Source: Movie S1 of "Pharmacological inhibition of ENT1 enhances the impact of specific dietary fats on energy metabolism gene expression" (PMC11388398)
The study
The authors remove the three Dictyostelium genes related to human ENT1, a protein that carries adenosine across membranes, and test how cells with and without ENT1 activity respond to decanoic and octanoic acid. They also put the human protein into these cells to ask whether it can stand in for the amoeba's own.

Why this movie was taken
It is part of the description of the human protein expressed in Dictyostelium. The cells are live ent1 triple-knockout amoebae (ent1 3-) expressing human ENT1 tagged with GFP; no fatty acid treatment is mentioned for this movie. Left panel: bright-field. Right panel: GFP-huEnt1 fluorescence (green), showing where the tagged protein is. The printed clock runs from 0 to 249 s over 250 frames, about 1 s apart. Scale bar 10 µm.

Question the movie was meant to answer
Where in a living cell is the tagged human ENT1 found, and does its distribution change over time?

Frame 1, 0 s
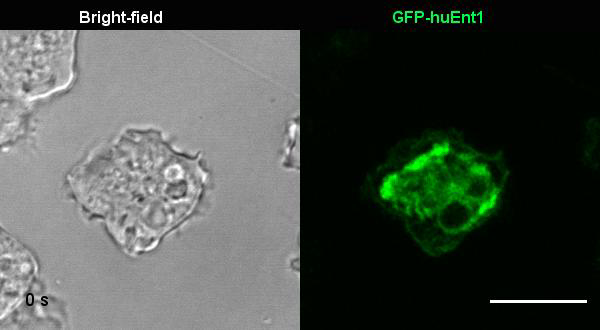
This is a Dictyostelium amoeba lacking its own three ENT1-related genes and making human ENT1 fused to GFP instead. ENT1 is a multispanning membrane protein that, in human cells, lets adenosine diffuse down its gradient across membranes, so the membrane it occupies determines which compartments it can connect. An amoeba offers several: the plasma membrane, ER, endosomes, and the contractile vacuole, whose tubules and bladders collect water and expel it at the surface. The movie asks which of these carry the human protein, and whether it moves between them.

At the start the cell is spread and ruffled, about 14 µm across. GFP-huEnt1 outlines its surface and small projections faintly, so some protein probably reaches the plasma membrane, but most sits inside, in thick patches beneath the cortex and a mesh through the cytoplasm. It also rims a dark, round compartment about 3 µm wide, which matches a smooth, pale body in bright-field; a smaller dark compartment lies nearby. The cortical patches and rimmed body could be collapsed and filled parts of the contractile vacuole, but ER, a nucleus or a large endosome could look similar in one frame. Filling and discharge would favour the contractile vacuole. Neighbouring cells are nearly dark, so expression probably varies.

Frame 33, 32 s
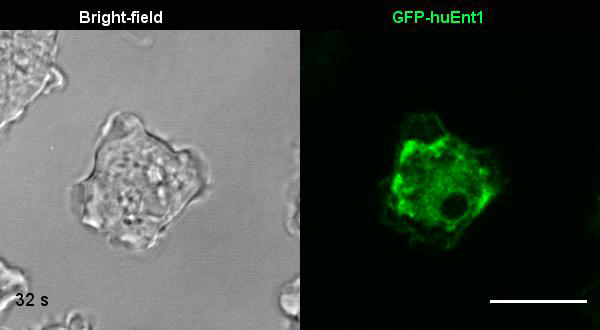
The amoeba is pushing out new protrusions while its internal GFP-huEnt1 membranes stay behind. From about 18 s a rounded lobe grows beside the upper cortical patch; GFP-huEnt1 faintly traces its edge but is nearly absent inside, probably because the actin meshwork filling a new pseudopod keeps organelles out. That thin outline following a moving edge strengthens the case for some protein at the plasma membrane.

The cortical patches reshape within seconds: one long band thickens, then spreads into a thinner, irregular sheet at the lobe's base. Such pliable membrane would suit flattened contractile vacuole, though ER pushed by the cortex could look alike. The smaller dark compartment flattens by 16 s and is lost by about 27 s; it may have emptied or left the focal plane. The 3 µm body keeps its size and shape throughout, which now makes a nucleus within ER, or a stable endosome, more likely than a filling bladder, although 32 s may be too short to exclude one.

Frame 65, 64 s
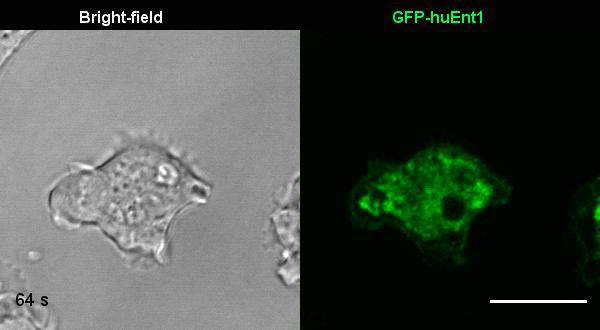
The amoeba is committing to one direction. It withdraws its upper lobe, flattening it by about 59 s and leaving fine spikes that are probably retraction fibres or filopodia, while a pseudopod on the opposite side from the rimmed body advances 2–3 µm. At 48–53 s that pseudopod is a faintly outlined, mostly organelle-free rim; by 64 s GFP-huEnt1 membranes have followed into it. This suggests that dense actin excludes organelles only at first, and cytoplasm then flows in, probably pushed by myosin II contraction elsewhere.

The thick band beneath the old lobe breaks into smaller patches, and signal builds at the new front and the opposite end, so membranes are redistributed without obvious transfer of protein to the surface. Small labelled rings appear near the front from 43 s, perhaps contractile vacuole bladders or endosomes, but no discharge is clear. The large body persists at nearly the same size, further disfavouring a cycling bladder. One neighbour now shows bright internal patches, so not all neighbours are dark.

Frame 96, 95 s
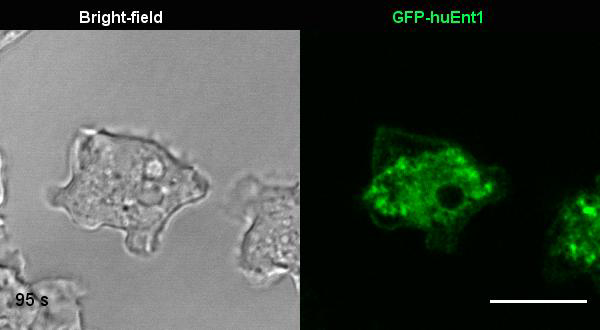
The amoeba changes course: the front it was extending stalls, and a new pseudopod pushes out beside it, so my reading that it had committed to one direction was premature. The old lobe narrows and loses its rounded front by about 74 s, while its GFP-huEnt1 membranes gather into a cap. The new protrusion starts around 80–85 s and reaches roughly 3–4 µm by 95 s. GFP-huEnt1 draws a thin line around it but leaves the interior nearly empty, again fitting plasma membrane label and actin-based organelle exclusion.

At the opposite end, GFP-huEnt1 membrane condenses into a bright crescent by 69 s, stays compact until about 80 s, then breaks into smaller patches. Contractile vacuole membrane can flatten and fragment this way after discharge, but no bladder is seen emptying into this crescent. The large body stays unchanged and looks smooth and grey, unlike the refractile vacuole nearby, so a nucleus surrounded by labelled ER is now most likely. The neighbour shows the same bright inner patches and faint edge.

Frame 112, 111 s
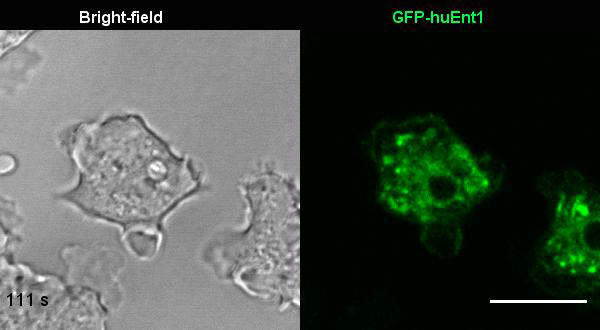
The amoeba reshapes a short projection on its nuclear side into a hollow cup. At 95 s this stump is blunt and forked; its end rounds from about 103 s, and by 111 s it is a ring about 3–4 µm wide. GFP-huEnt1 draws its curved walls but stays out of its centre. This is probably a macropinocytic cup, in which an actin ruffle encloses medium, and its wall would be plasma membrane, further supporting a small surface pool. No internalised vesicle is seen yet, so a curling, retracting pseudopod remains possible.

On the far side, labelled patches enter the formerly empty pseudopod as its edge rounds, repeating the delayed organelle entry. By 111 s a second dark, rimmed gap lies beside the nucleus, roughly where the refractile vacuole sits; its membrane may carry some huEnt1, but squeezed ER could also outline it. The neighbour's bright membranes cluster into loops, then strands, as contractile vacuole could, and its own large dark body comes into view, fitting a nucleus.

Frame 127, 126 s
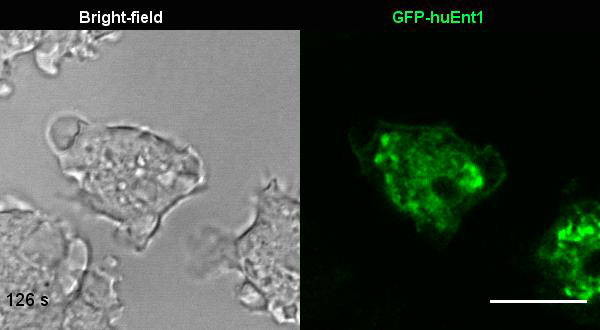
The amoeba loses a vacuole beside its nucleus while GFP-huEnt1 membrane condenses next to it, a first but uncertain hint of this protein on a contractile vacuole. The rimmed gap is open at 112–115 s, narrows from 116 s and closes by about 120 s. Over the same seconds label builds into a bright crescent on its outer side, and the matching refractile vacuole shrinks and breaks up by 119–121 s. A contractile vacuole bladder empties by a brief kiss-and-run fusion (PMC9344532), and the surface outline here stays faint, as retained bladder membrane would leave it. But the closure takes about 4–5 s, and a bright inclusion tumbles inside the vacuole until about 116 s, which suits an endosome with contents better than a water-filled bladder. Movement out of focus also remains possible.

Beyond the crescent, a faintly outlined lobe at the cell's corner encloses a phase-dark pocket that widens from about 117 s, probably a ruffle folding over medium. The hollow projection collapses to a pointed stub by about 123 s. A ring only about 0.8 µm wide appears at its base from about 120 s, so it may have taken in a small vesicle, though a retracting pseudopod is as likely. Meanwhile, a rounded lobe with few labelled organelles grows at the opposite end.

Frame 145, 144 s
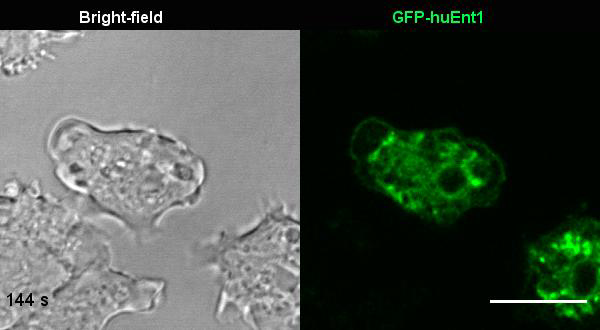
The amoeba probably closes a macropinosome at the corner beside its nucleus. The phase-dark pocket in the faintly outlined corner lobe is still bounded by ruffle edges at 131–133 s, then pinches into a separate oval vacuole of about 2 by 1.5 µm by 135–136 s. Because it arises at the cell edge, where GFP-huEnt1 draws only a thin line, it is more likely to hold swallowed medium than to be a contractile vacuole bladder refilling. Its wall would then come from plasma membrane carrying little huEnt1. The bright crescent meanwhile loosens into patches by about 135 s, and by 142–144 s these border the vacuole's inner side while its outer side stays weakly labelled. They could be contractile vacuole or endosomal membranes gathering at the new vacuole, or simply lie next to it. The neighbour also opens a dark, labelled compartment among its patches. The nucleus stays the same size.

Meanwhile the cell pulls in its pointed projection below the nucleus and lengthens toward the opposite lobe. That lobe broadens but stays nearly empty, with labelled membranes gathered at its base. Its surface outline is clearer, but a steeper edge or focus shift could explain this without huEnt1 moving to the plasma membrane.

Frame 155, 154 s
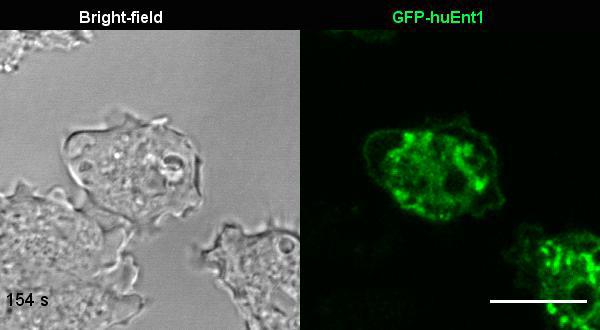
The amoeba keeps its new vacuole and gathers GFP-huEnt1 membranes around it, as expected if a macropinosome is meeting internal membranes. The phase-dark vacuole, still roughly 2 µm long, shifts from the corner toward the nucleus and sharpens in bright-field by 151–154 s. Label around it rises by about half between 143 and 151–153 s. The border is uneven: strongest in a band squeezed between vacuole and nucleus, ending in a bright knob, and weaker toward the cell surface. By 154 s the band is thicker and patches curl around a smaller dark centre. Endosomal vesicles or contractile vacuole membrane could be collecting there, but the vacuole also moves closer to patches that were already present. From 153 s a bright refractile vacuole comes into view beneath it, without its own matching dark space in the label.

The cell also shortens and rounds slightly. Its far lobe merges into a broad, organelle-poor rim, while small ruffles and a pointed corner form near the vacuole, all thinly outlined by huEnt1.

The neighbour loses its small dark compartment by about 147 s, through emptying or a focus change, and spreads a faintly labelled ruffle by 152–154 s. Across both cells, huEnt1 remains mainly internal.

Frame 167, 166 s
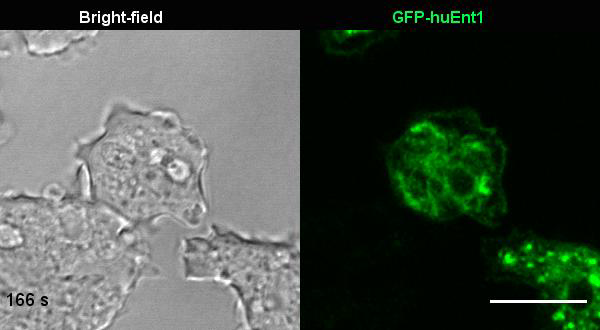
The amoeba retracts its far lobe and rounds up. The organelle-poor rim there shrinks to an unlabelled pocket about 2.5 µm wide at 160 s, which matches a pale round body, and labelled mesh fills it by about 164 s. A thin labelled outline still marks a clear rim and ruffles on the opposite side.

As the cell rounds, its internal huEnt1 resolves into curved strands and a nearly complete ring around the unchanged nucleus. Nuclear envelope joined to ER would look like this, so the ER probably carries part of the pool, although a shift in focus could also expose the mesh.

The band beside the nucleus parts into two knobs by 156–158 s. Curved membrane borders a dark space between them at 158–162 s, and this space coincides with the phase-dark vacuole, now about 1.6 µm wide and more than 3 µm inside the cell edge. The probable macropinosome has therefore moved inward and lies within huEnt1 membrane, which supports an endosomal share of the pool, although neighbouring contractile vacuole pressed against it could look the same. The refractile vacuole beside it persists without a matching dark space.

The labelled neighbour pushes a blunt front toward this cell, and bright huEnt1 patches follow into it within seconds, repeating organelle entry behind a faint leading edge.

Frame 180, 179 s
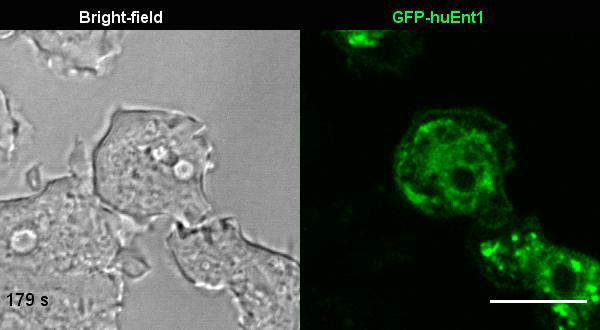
The two labelled amoebae push toward each other until their ruffled edges nearly meet at about 177–179 s, and touching is possible. The central cell's short projection and the neighbour's broadening front both carry only a faint GFP-huEnt1 outline, so neither gains obvious surface protein as it extends.

The neighbour's huEnt1 patches gather into one cluster behind its front by about 170–175 s, then partly scatter into small puncta. Contractile vacuole membrane can remodel this quickly, but endosomes clustering and dispersing would look similar, and no bladder clearly empties. Its dark body, about 3 µm wide and rimmed by label, moves into view and stays intact, supporting a nucleus.

In the central cell, the opposite side smooths while huEnt1 membranes line it as patches. The bright knob beside the nucleus spreads and dims between 175 and 179 s, yet the adjacent refractile vacuole persists, so the membrane probably flattened or left focus rather than collapsing from a discharge. The nucleus and diffuse internal mesh remain, consistent with an ER pool.

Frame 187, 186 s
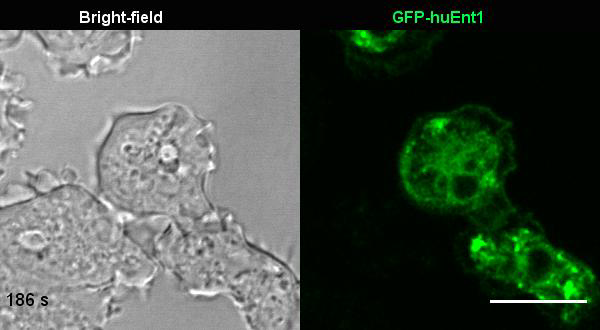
The amoeba loses the refractile vacuole beside its nucleus from view, but GFP-huEnt1 gives no sign of a discharge. The vacuole holds its size until about 182 s, then fades steadily, its bright area falling from about 2.9 to 1.5 µm² by 186 s, while a neighbouring vacuole remains. No dark, labelled space matched it beforehand. The huEnt1 knob, about 1.5 µm away beside the nucleus, tightens slightly by 182 s but does not brighten as the vacuole fades. Gradual loss without a change in label suits a vacuole leaving the focal plane better than a bladder collapsing. The phase-dark vacuole touching it keeps a small matching gap in the labelled mesh throughout, so that one does lie in the plane of the label. The surface outline gains no obvious label.

Elsewhere in the cell, huEnt1 patches along one side thin out while another gathers beneath the opposite cortex, showing redistribution within the internal pool. The ring around the nucleus persists.

The labelled neighbour's scattered puncta merge by about 182–184 s into clusters and a mesh, and its intact nucleus moves forward. This fast coalescence suits contractile vacuole remodelling, though clustering endosomes could do the same. Its faint front now appears to touch the central cell's projection.

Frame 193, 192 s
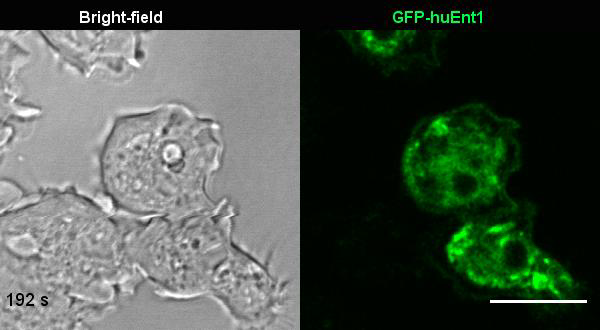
The labelled neighbour pulls its body forward, and its GFP-huEnt1 membranes flatten against the cortex. Its rear narrows into a tapered tail, probably through myosin II contraction, while its front rounds and fills the gap between the two adjoining cells. The compact front cluster spreads into a curved band, and puncta facing the central cell join into a bar about 2 µm long from 188 s. Pliable sheets near the cortex fit flattened contractile vacuole better than separate round endosomes, although no bladder fills or empties. The leading edge stays faint.

In the central cell, the remaining refractile vacuole and its phase-dark companion blur at 187–189 s and return as crisp outlines by 190–192 s. Vacuoles therefore move through the focal plane within seconds here, which supports focus rather than discharge for the loss at 186 s. The knob beside the nucleus dims. A second dark space about 2–3 µm wide, already present by 182 s, becomes clear beside the nucleus by 189 s, then blurs. It lacks an obvious refractile counterpart, so it could be a second nucleus, which is common in axenically grown *Dictyostelium*, or a vacuole passing through focus. The mesh around the nucleus persists, so the pool remains mainly internal.

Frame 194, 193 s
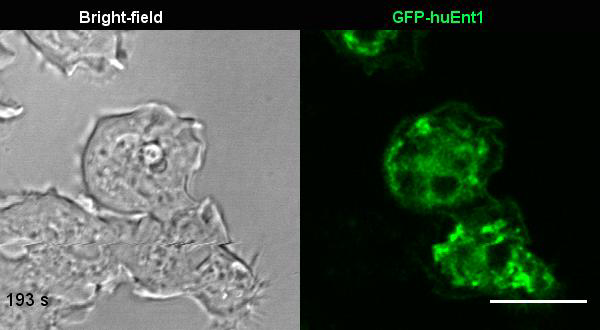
The amoebae change little in this second. All the cells jump sideways together, and a horizontal tear crosses the bright-field image, so the field was probably moved during the scan and this is not migration. The tear runs through the labelled neighbour, so the broken look of its front band and cortical bars cannot be read as membrane fragmentation. Its nucleus, bright GFP-huEnt1 clusters and faint surface outline all persist.

In the central cell, the dark space beside the nucleus is visible again with a diffuse labelled border and still no refractile counterpart. That modestly favours a second nucleus wrapped in ER, although a focus change during the shift could also expose it. The refractile vacuole and its smaller companion remain, with no sign of discharge. A small dark gap in the labelled mesh roughly matches the companion, but its border is too weak to show huEnt1 on that membrane. The protein stays mainly internal.

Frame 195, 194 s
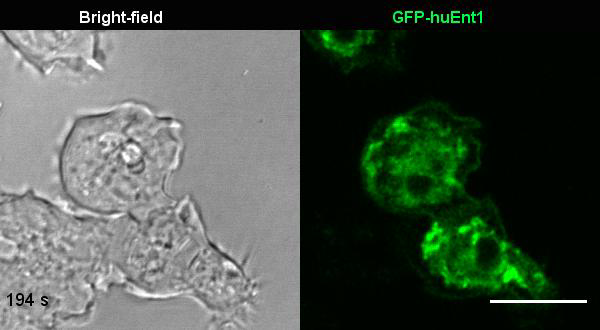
The amoebae keep nearly the same organisation over this second. All the cells slide sideways together again, so the field is still being moved and they have not migrated. The labelled neighbour is now imaged without the tear: its nucleus is intact and round, bordered by GFP-huEnt1, and the cortical bars facing the central cell are joined into a lumpy loop. This confirms that its membranes had not fragmented. The dense patch at the base of its tail also persists.

In the central cell, the nucleus stays clear while the dark space beside it fills with diffuse label. Such a fast loss suits a slight focus change and weakens the case for a second nucleus. The small dark gap in the mesh moves with the companion vacuole, so it probably is that vacuole, but neither it nor the refractile vacuole has a distinct bright rim. They may be endosomes with little huEnt1, or bladders cut off-centre. The surface outline remains faint.

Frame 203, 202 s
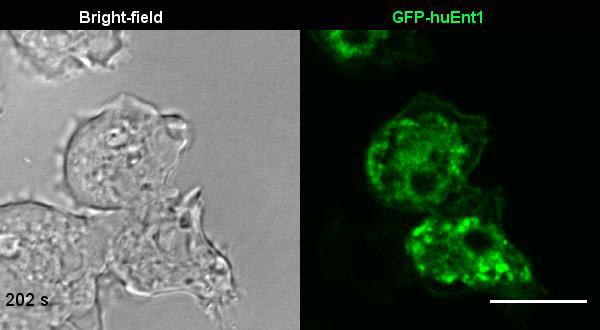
The labelled neighbour hauls in its tail, and its internal GFP-huEnt1 membranes are rearranged as the rear contracts. The tail shortens and broadens by roughly 2 µm, leaving fine fibres behind, as myosin II-driven retraction would. The dense patch at its base branches by 198–199 s, then breaks into several bright pieces by 201–202 s, while the front loop separates into puncta. This suits contractile vacuole sheets vesiculating under flow, although clustered endosomes pushed apart would look alike. No bladder clearly empties, and the nucleus stays intact.

In the central cell, a compact cortical patch spreads into a thin band by 198–201 s, then becomes beaded, again like pliable contractile vacuole membrane. A dark space reappears beside the nucleus from 197 s and persists, without an obvious refractile counterpart, so I may have discounted a second nucleus too soon. The refractile vacuole becomes less distinct by 202 s, but no labelled membrane condenses there to support discharge. Faint folds between the cells probably are plasma membrane ruffles, still carrying little huEnt1. Under the neighbour's pointed ruffle, a phase-dark triangular pocket rounds up between about 197 and 202 s, probably a macropinosome forming.

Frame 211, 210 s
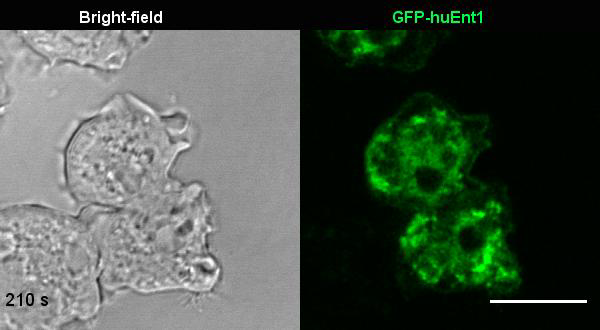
The labelled neighbour draws in its tail and remodels its GFP-huEnt1 membranes as it does so. The bright pieces at the tail base pack into one compact knob by 206–207 s, then stretch into a band alongside the intact nucleus by 209–210 s. Reversible gathering and spreading like this favours pliable contractile vacuole membrane over separate endosomes, although flow past the nucleus could smear a cluster the same way. Its pointed ruffle facing the central cell rounds into a blunt lobe. The phase-dark vacuole that rounded up under this ruffle, about 1 µm wide, moves inward to lie beside the nucleus, and labelled patches collect near it by 208–210 s. Some of the label entering the lobe may therefore belong to membranes meeting a new macropinosome, behind an edge that stays faintly outlined.

In the central cell, the refractile vacuole is lost by about 203–204 s, but no labelled collapse marks its site, so it may have drifted out of focus. A small dark compartment, thinly rimmed by huEnt1, matches a body in bright-field by 209–210 s and could be a small bladder or endosome. The space beside the nucleus becomes a slot beneath the cortical membrane, then irregular gaps, which weakens my second-nucleus reading.

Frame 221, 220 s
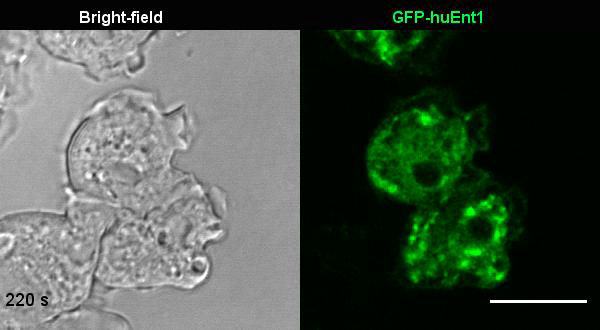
The labelled neighbour breaks its GFP-huEnt1 membranes into smaller units while its cell body draws together. The band beside the nucleus divides into pieces that partly encircle it by 217–220 s, and the sheet on the opposite side becomes rows of puncta. At 211–213 s bright pieces border the phase-dark vacuole that came in from the ruffle, and a dark gap in the label matches it, so some of these membranes meet a probable macropinosome; it leaves view by about 215 s. A thin, weaker rim around the nucleus, clear at 212 s, looks distinct from these pieces, so dim nuclear envelope/ER and bright, probably contractile vacuole, membranes may be separate pools. By 220 s the tail fibres are gone. At that corner, a ring of huEnt1 surrounds a dark centre about 1 µm wide that matches a round vacuole, so this vacuole probably carries the protein. It could be a small bladder or a macropinosome; no filling or discharge is seen.

In the central cell, the irregular gaps narrow to a slot beneath a thin cortical layer, then fill with diffuse mesh, further weakening the second-nucleus reading. Beside the ruffles, a stronger inner layer lies separate from their faint outline at 212–213 s, so cortical label is mostly not plasma membrane. An unlabelled cell pushes a lobe between the two.

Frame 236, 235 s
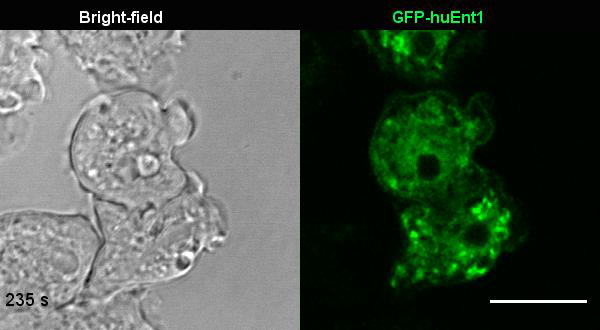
The central amoeba's GFP-huEnt1 membranes spread out while a vacuole sharpens into view beside its nucleus. Its bright cortical patches dim and thin, and from about 228 s a fine outer line separates from the remaining inner patches, showing a weak surface pool alongside a larger subcortical one. The refractile vacuole is irregular but already visible at 222 s and is a crisp ring roughly 2 µm wide by 232–235 s. It could be a filling contractile vacuole bladder, but huEnt1 neither rims it nor leaves a matching hole, so it probably lies outside the fluorescence plane and says little about localisation. The nucleus remains separate, within diffuse, probably ER, label. The pointed ruffle rounds into a faintly outlined lobe.

In the labelled neighbour, the pieces around the nucleus join into thick curved bands by 225 s, then break into beads and small loops from 228 s. This repeated joining and splitting further favours contractile vacuole membrane, though endosome clustering remains possible. Its corner vacuole persists, without discharge, as the opposite corner draws into a point.

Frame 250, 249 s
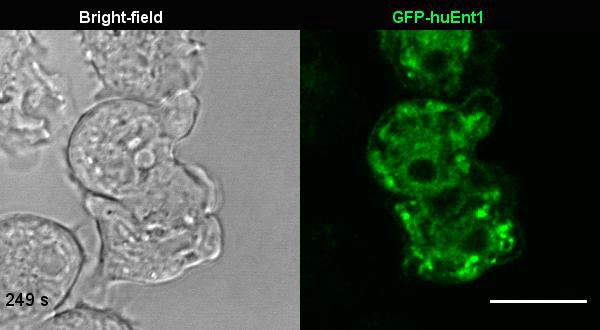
The labelled neighbour empties its corner vacuole at the surface, the clearest discharge in the movie. The vacuole, about 1.5 µm wide and directly beneath the cell edge at the former tail, is intact at 241 s and gone at 242 s. In that same second the dark space it left in GFP-huEnt1 fills, its label roughly doubling, and the bulging edge above it becomes slightly dented. The cells elsewhere do not change abruptly, so a general focus shift does not explain the loss. Label keeps rising at the site until 246 s while the surface line there does not brighten, as expected if the membrane stays inside after a kiss-and-run contractile vacuole discharge (PMC9344532). A post-lysosome of about 2 µm can also be exocytosed (PMC7262877), so contractile vacuole is probable, not certain.

The central amoeba gathers its huEnt1 membranes into thick patches beneath the cortex, reversing the thinning seen before 235 s. Patches line most of the edge by 247–249 s, separate from a finer surface line, while labelled membrane enters the lobe's base and its outer rim stays faint. The dimmer mesh and thin border around the nucleus suit ER and nuclear envelope. The refractile vacuole still has no matching hole. The neighbour also retracts its pointed corner as the adjoining unlabelled cell rounds and withdraws.

Over 249 s, huEnt1 stays mainly internal, probably on contractile vacuole, endosomes and ER, with a weak surface pool. Its membranes continually rearrange, without clear transfer to the surface; organelle markers would be needed to confirm these identities.

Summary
ENT1 can connect only the compartments whose membranes it occupies. In these moving amoebae, GFP-huEnt1 sits mainly on internal membranes: bright patches beneath the cortex, a dimmer mesh and a thin border around the nucleus, with only a faint line at the cell surface. The cells repeatedly extend organelle-poor fronts (about 18–32, 80–95 and 190–202 s). Labelled membranes enter some of them seconds later, probably because dense actin first excludes organelles.

The bright patches spread, condense and break up within seconds, as pliable contractile vacuole membrane could. The best sign of a discharge is in the labelled neighbour at 241–242 s: a vacuole beneath its edge, surrounded by label from about 220 s, disappears within one second, and its dark space in the label fills at once. A slower loss at 114–120 s also comes with a labelled crescent, but that vacuole held a tumbling inclusion and may be an endosome. The losses at about 186 and 203 s show no change in label and are probably focus drift. Vacuoles also form at the surface. A phase-dark pocket at the central cell's corner pinches off at 134–136 s and moves inward among labelled membranes by 162 s, and the neighbour does much the same at 197–213 s, both probably macropinosomes. The labelled neighbour lies against the central cell by the end. The sideways jump at 193–194 s was field movement.

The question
The movie answers this partly. It clearly shows that huEnt1 is mainly internal: cortical patches and mesh dominate at 0, 126, 179, 202 and 249 s. A faint line follows the moving surface, including the lobe at 249 s, so a small plasma membrane pool is likely; the outermost 0.4 µm of the central cell holds only about 4–6% of its signal through 0–166 s. The distribution does change, but as rearrangement within the internal pool; no clear transfer to the surface appears over 249 s, not even at the 242 s discharge. Contractile vacuole is supported mainly by 220–246 s, endosomes by the labelled membrane around probable macropinosomes at 158–162 and 211–213 s, and ER and nuclear envelope by the rim and mesh at 166–179 s. The authors' caption to a companion movie of the same cells names plasma membrane, endosomes and contractile vacuoles, which fits. Without organelle markers, and in one optical plane, this movie alone cannot settle the share of each.

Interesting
First, the bright huEnt1 patches may be contractile vacuole membrane. If so, huEnt1 could let adenosine cross between cytosol and bladder lumen and leave with the discharged fluid, as proposed for cAMP (PMC9344532). I am moderately confident of the location, but the function is a guess. Co-expressing dajumin or a V-ATPase marker, applying hypo-osmotic stress and measuring released adenosine would test both.

Second, the bright patches and the dim perinuclear mesh may be separate pools, perhaps mature protein and protein held in the ER. Confidence is moderate for two pools, low for retention. An ER marker and photobleaching of each pool would show whether they exchange.

Third, probable macropinosomes begin at the faintly labelled surface and later lie among much brighter membranes; label around one rises by about half between 143 and 151–153 s. HuEnt1 could be delivered to young endosomes by fusion, or labelled vesicles could merely collect beside them. Confidence is moderate for the association and low for delivery. Fluorescent dextran to mark swallowed medium, with fast z-stacks, would distinguish them, and would also show whether refractile vacuoles without a labelled rim, such as the one at 179 s, are simply out of plane.

